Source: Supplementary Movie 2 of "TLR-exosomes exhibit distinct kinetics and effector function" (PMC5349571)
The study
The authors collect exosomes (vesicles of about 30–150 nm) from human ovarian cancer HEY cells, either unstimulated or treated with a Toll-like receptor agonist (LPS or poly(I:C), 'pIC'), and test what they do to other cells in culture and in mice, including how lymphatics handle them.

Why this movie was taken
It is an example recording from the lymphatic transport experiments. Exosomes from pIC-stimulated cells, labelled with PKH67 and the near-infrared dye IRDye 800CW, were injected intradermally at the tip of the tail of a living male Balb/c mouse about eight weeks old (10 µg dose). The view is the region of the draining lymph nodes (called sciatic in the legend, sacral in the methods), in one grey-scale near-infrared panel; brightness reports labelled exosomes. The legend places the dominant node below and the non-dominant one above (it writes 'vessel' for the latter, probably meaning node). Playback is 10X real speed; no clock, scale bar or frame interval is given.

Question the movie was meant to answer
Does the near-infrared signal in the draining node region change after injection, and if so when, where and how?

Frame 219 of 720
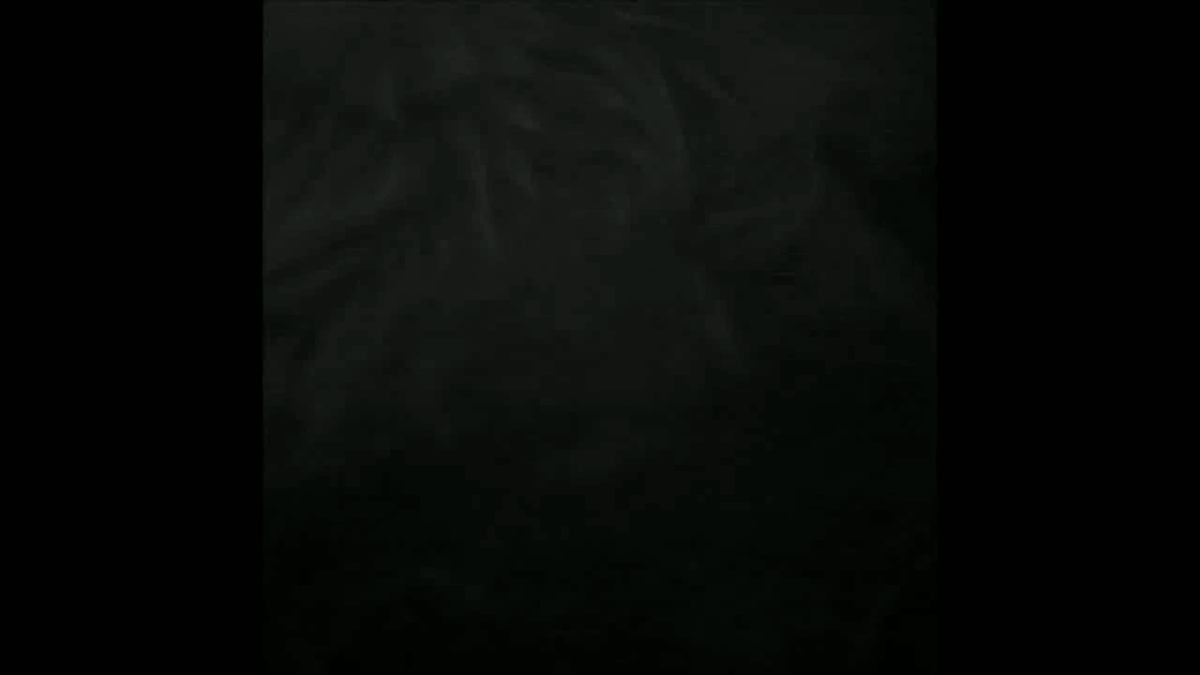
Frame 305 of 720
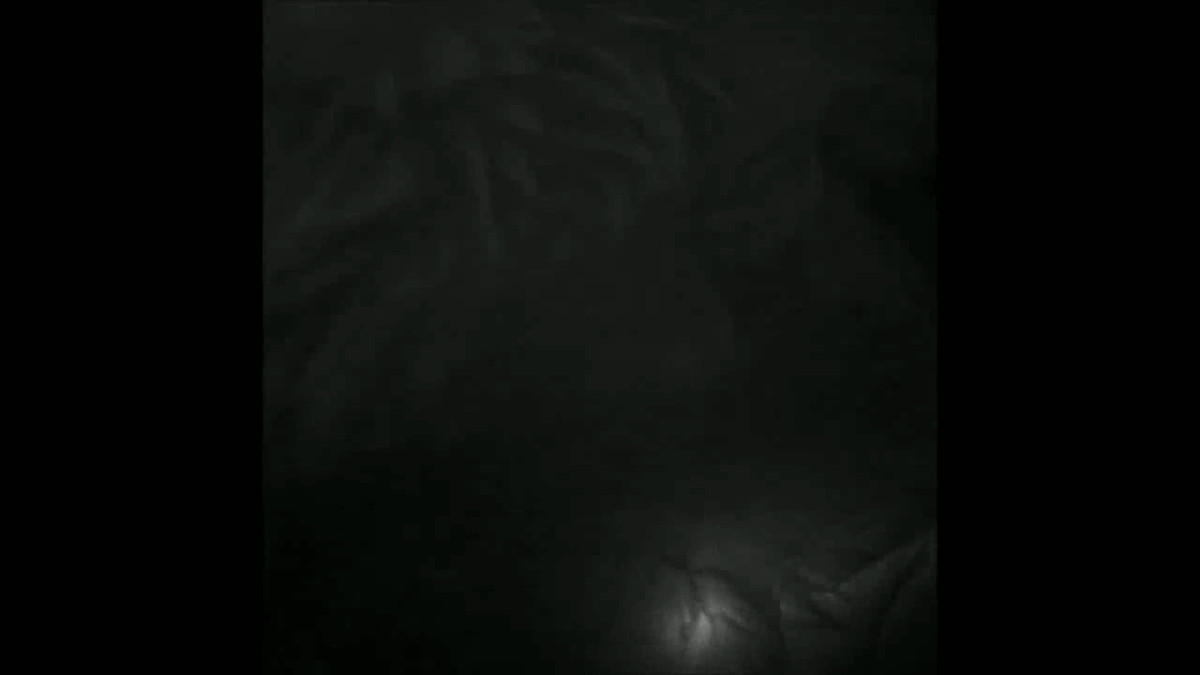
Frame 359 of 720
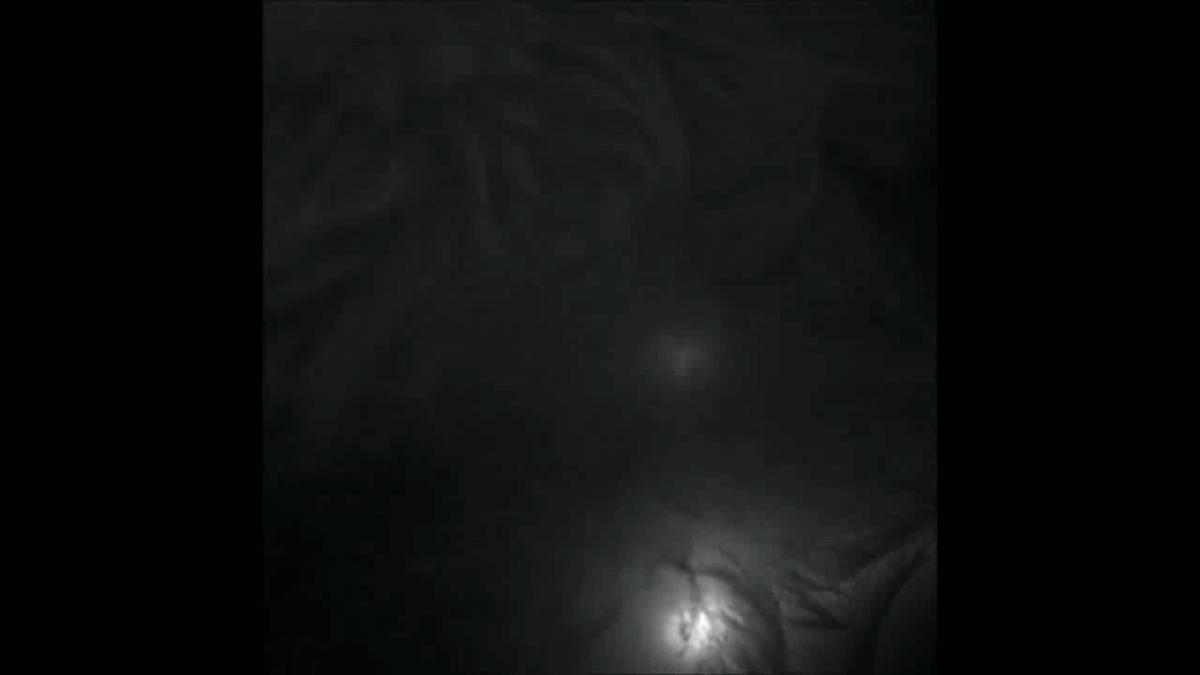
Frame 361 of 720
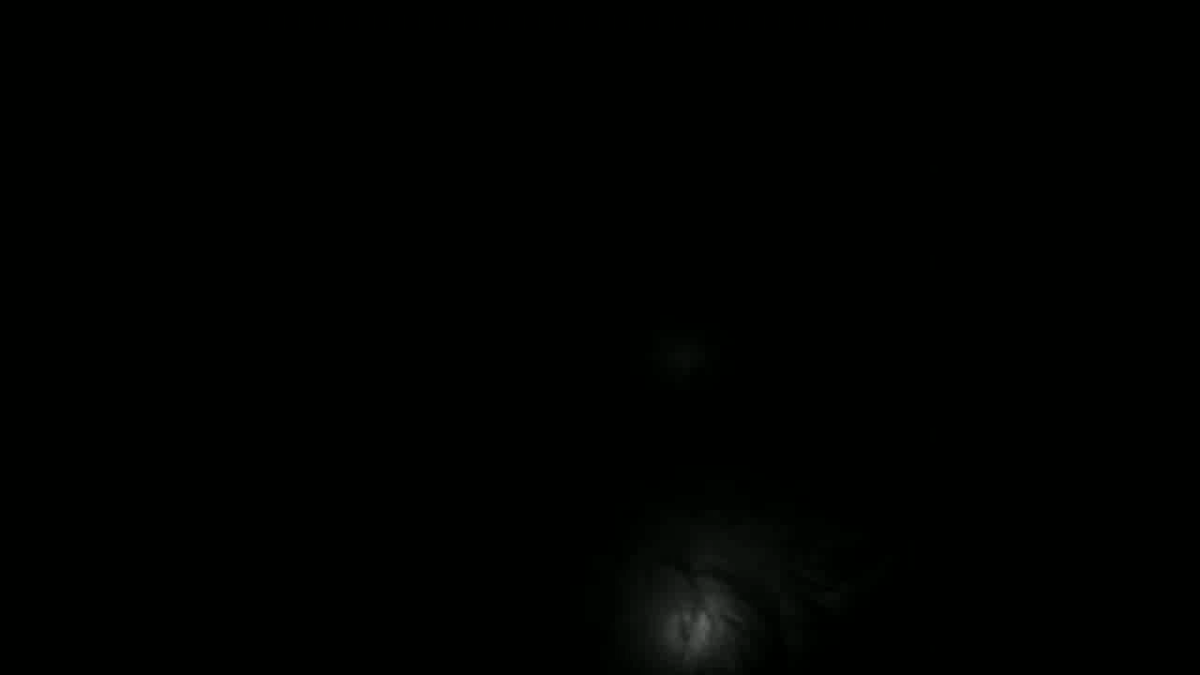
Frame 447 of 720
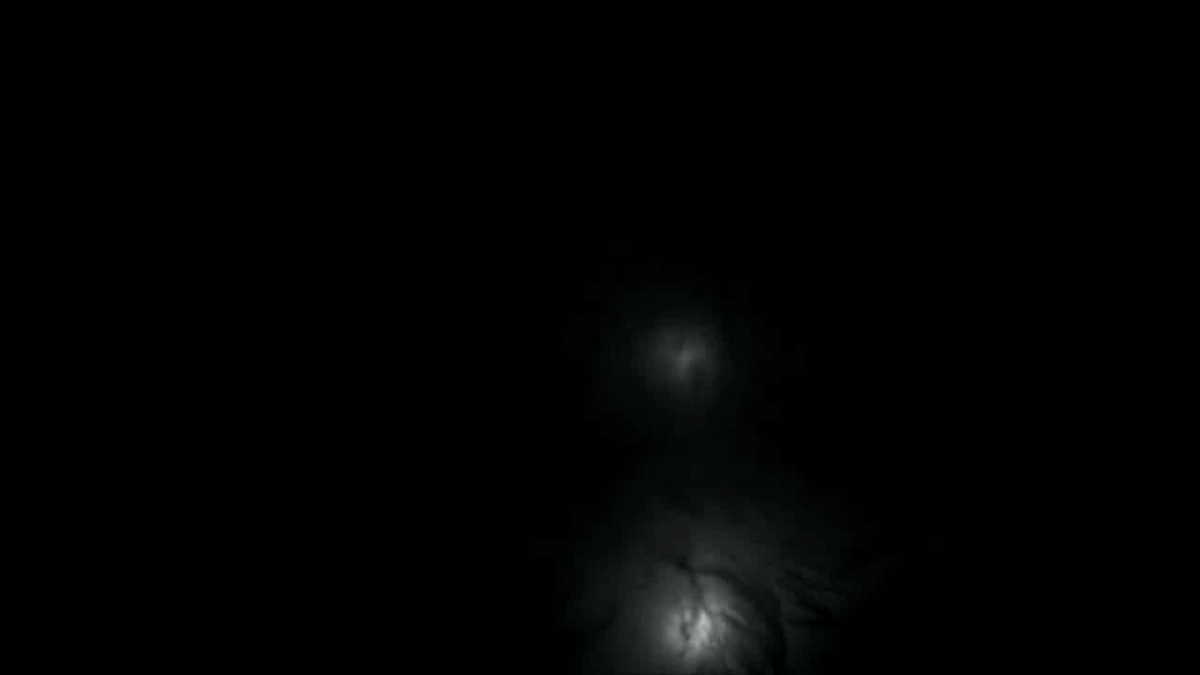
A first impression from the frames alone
Dominant node fills in kept steps while the area beside it loads before each step and dims during it. Frames and notes: the node gains near 233-241, 257-267, 277-287, 301-313 and 335-347 and never drops back between gains. The streaked area peaks near 257, 277-279, 303 and 339, just before or as the node rises fastest. Established: collecting lymphatics move lymph in contractile packets between valves. Inference: a final collector segment fills, then empties into a node that retains the load. A plain recording of nodes filling would not be expected to resolve this ejection cycle. No single vessel wall or moving packet is resolved, so repeated body movement remains an alternative.

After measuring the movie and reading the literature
Lymph packets arrive one by one at node
In one mouse given glowing vesicles in the tail tip, the skin over the path into the main lymph node brightened and dimmed in separate pulses, and around each of four pulses the node jumped to a new brightness and kept it.

Collecting lymphatics are known to move lymph in packets. This movie shows them reaching one node. From frame 225 to 359, in one mouse, all 4 of 4 detected steps in the lower node's brightness come with a pulse in the strip of skin leading to it: the strip peaks 0 to 6 frames before the fastest rise, then loses 60 to 73% of its gain. The node falls back by no more than about one grey level. In 3 of 4 the brightening runs in order from the body edge to the node; the earliest event lacks a clear far-end peak. The far strip leads the node's rate of rise by 2 frames (r=0.73, none of 1000 shifts as high).

Several results limit this. After the display reset at 361 the pattern holds in 5 of 8 usable steps, and the lag test changes with the window (p=0.15; p=0.012). The upper node has its own pulsing inlet, but fits in 4 of 7 steps and its lag is not significant (p=0.25). I therefore do not extend the claim to it. The near strip does not lead; only the far one does. Inlet loss does not balance node gain. The other movie has no node, so the finding has no repeat.

Artefacts are unlikely. Distant flicker is unrelated to the steps (r=-0.06), crease movement likewise from 299 on (r=-0.03), and the inlet dims while the node brightens. Creases near the node could not be tracked for the first two steps.

What is seen is packet arrival with retention. What is untested is cause: whether the segment in view contracts, whether a valve holds the load, or whether a packet is pushed from upstream. The two nodes' rates co-vary in 361-560 but not before, so a shared drive is possible for part of the movie.

The source paper already reports packet frequency in vessels and nodes and attributes packets to pumping. Fig. 5B's node curves show no visible steps, Fig. S9 shows stills of this field and Fig. S10B about 16 packets per minute at nodes; Figs 1 and 4 hold no such recording. The nearest paper opened, PMC4834495, counts node packets in the same preparation. What is left is the pairing of inlet dimming with kept node steps, in four events. I call it a new case of a known kind.

If a frame is about one second (inferred), these packets come 2 to 3 per minute. Raw frames could show whether the published count includes smaller fluctuations.

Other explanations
Body movement or changed skin folds (about 5%). For: the animal does shift, up to 4.8 px at 329 and about 5 px near 713, and movement was not tracked at the node itself before 299. Against: crease speed is unrelated to core rate (r=-0.03) and no core step falls at 329; tracker recovers an imposed 2 by 3 px shift. | Gain, display or compression (about 3%). For: the frame flickers, and a codec holds and steps values after 361. Against: flicker r=-0.06 with core rate; inlet and node change with opposite sign. | Node light scattered over nearby skin (about 2% for the pulses). For: the near halo follows the node and near parts dim only 17-37% in the three later events. Against: the far area rises first and falls as the node brightens. | Packets driven from upstream, by breathing or by shared body pressure, instead of the segment in view (about 40% as the driving force). For: rates of both nodes co-vary in 361-560 (r=0.63, none of 2000 shifts as high); against a constant shared drive: r=-0.41 in 201-359. Not excluded.

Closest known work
Nearest: PMC4834495 (opened by passages): same group, same tail injection and sciatic nodes, 1 frame/s, packet frequency at nodes in arrival and steady state. Same: packets detected at a filling node. Left as new: the inlet's rise and fall set against kept node steps in 4 of 4 events; its figures and movies were not viewed and might show this. | PMC3744037 (passages): packets in dominant and non-dominant rat tail vessels; node filling not tracked in the passages read. | PMC8123113 (passages): tail packets as a readout of stroke volume; no inlet-node pairing seen. | PMC4785392 (passages): contraction and valve cycle resolved directly in an exposed collector leaving the inguinal node; outflow, not filling. | PMC3239381 (passages): cites 1 to 5 pulses/min in efferent vessels of arthritic mice; measures node dye signal; no step-by-step link seen.

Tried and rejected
Extending the claim to the upper node: 4 of 7 steps, lag +4 frames, p=0.25, or 0.21 after subtracting the skin between, so not kept. Cross-control: inlet 2 against the lower core p=0.60, inlet 1 against the upper node p=0.055 with the wrong sign of lag; in 561-719 the latter reached p below 0.001 at -6 frames, which suggests partly shared timing. Extending to frames after 361: p=0.15, 0.012 in 451-705, 5 of 8 usable steps. Near part alone: it peaks 2 frames after the core rate, so only the far part leads. First flicker correction crossed the display reset and was redone. First motion script failed. Integrated inlet loss is a third to a sixth of the node gain, so no volume balance. Movie 1 slow waves show no reliable direction.

